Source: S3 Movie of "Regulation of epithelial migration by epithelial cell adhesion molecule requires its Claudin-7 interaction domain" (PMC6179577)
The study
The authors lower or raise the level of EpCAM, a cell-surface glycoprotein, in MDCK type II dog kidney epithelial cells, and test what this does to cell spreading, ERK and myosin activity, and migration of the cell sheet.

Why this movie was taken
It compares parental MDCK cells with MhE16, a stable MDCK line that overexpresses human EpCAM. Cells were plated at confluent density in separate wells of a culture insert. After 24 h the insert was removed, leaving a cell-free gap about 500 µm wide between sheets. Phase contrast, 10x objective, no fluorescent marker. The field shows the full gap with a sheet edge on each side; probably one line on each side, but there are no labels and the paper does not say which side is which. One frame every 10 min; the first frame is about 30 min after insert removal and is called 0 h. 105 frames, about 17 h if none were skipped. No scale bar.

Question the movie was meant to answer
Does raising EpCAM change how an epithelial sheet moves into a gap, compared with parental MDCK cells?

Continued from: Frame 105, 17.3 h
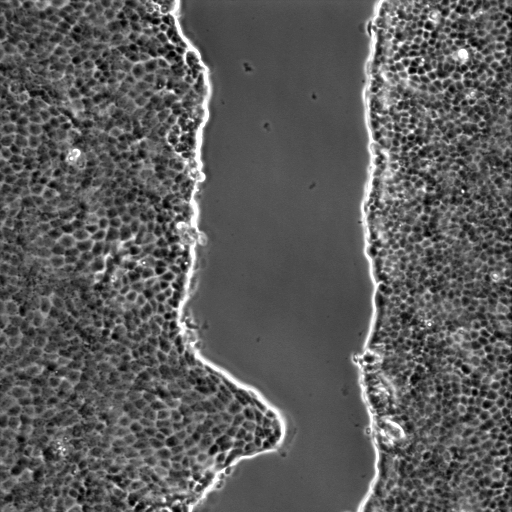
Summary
MDCK sheets generally enter a gap when border cells extend Rac-driven lamellipodia and pull followers through cadherin junctions, while actomyosin along the edge can restrain them. Taking the initial gap as 500 µm, both sheets start at about 9 µm per hour. The opposite sheet then slows to about 3–4 µm per hour by 7–9 h and recovers to about 5. Outside its lobe, the ragged sheet rises to 11–13, falls to 5–7 between about 9 and 14 h, and ends near 8–11. At first its deep cells move faster than its border, about 17 µm per hour, crowding the front rows. Between 2.8 and 4.3 h the margin breaks through at two sites. One becomes a lobe of elongated cells, about 120 µm forward by 5.3 h; the other is absorbed by its neighbours from about 6.7 h. Deep inflow nearly stops from about 7 to 11 h, then returns, first behind the lobe. The lobe widens by 10.5 h, sharpens by 13.8 h and is a broad wedge by 17.3 h. Its tip has gained about 285 µm, the rest of that margin about 130–185 µm, and the opposite sheet, with smaller cells and a smoother border, about 80–100 µm. The gap never closes. Forces and signalling are not visible, so traction, border tension and crowding remain inferences.

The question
The movie answers this partly. The two sheets clearly migrate differently: at 5.3, 10.5 and 17.3 h the ragged margin outside its lobe has gained roughly 60, 105 and 155 µm, against about 33, 56 and 90 µm opposite. The sister movie of a second overexpressing clone, MhE33, shows a similar pairing: a faster, lobed sheet of larger cells facing a slower sheet of smaller ones. That makes a single-field accident less likely. Which side overexpresses EpCAM cannot be seen in either, and the movie legends do not settle it: one calls MhE33 faster than MDCK, yet others say depletion speeds migration and re-expression slows it. Density could also contribute. The opposite sheet is slightly denser at 0.0 h and about a quarter denser at the end, and the less dense sheet is the faster one in the four movies compared. In other MDCK work, cell speed rises with cell size (PMC5990758).

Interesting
1. Early protrusions do not predict the lobe. The tongue present at 0.0 h never leads, whereas the dominant lobe arises elsewhere by 4.3 h, after hours of follower inflow. In MDCK II sheets, followers pull on and select future leaders before these protrude (PMC6110746). Fairly sure for this field; test with traction microscopy and ERK and Rac reporters across many edges.

2. The ragged sheet's interior moves in episodes: fast to about 5 h, still from about 7 to 11 h, fast again at 12–14 h. The border advances throughout, so it seems alternately crowded from behind and stretched from in front. Movement is measured from the cells, but the cause is uncertain: slow mechanical waves, density changes or the limited reach of border pull. Test with labelled nuclei, stress mapping and a wider field.

3. The concave notch beside the lobe fills unusually fast, 40–50 µm mostly between 15.0 and 15.8 h. A contractile cable could pull it outward, or followers could crawl in. The movement is clear but the cause uncertain; image myosin and actin live, then cut the edge by laser or inhibit Rac locally.

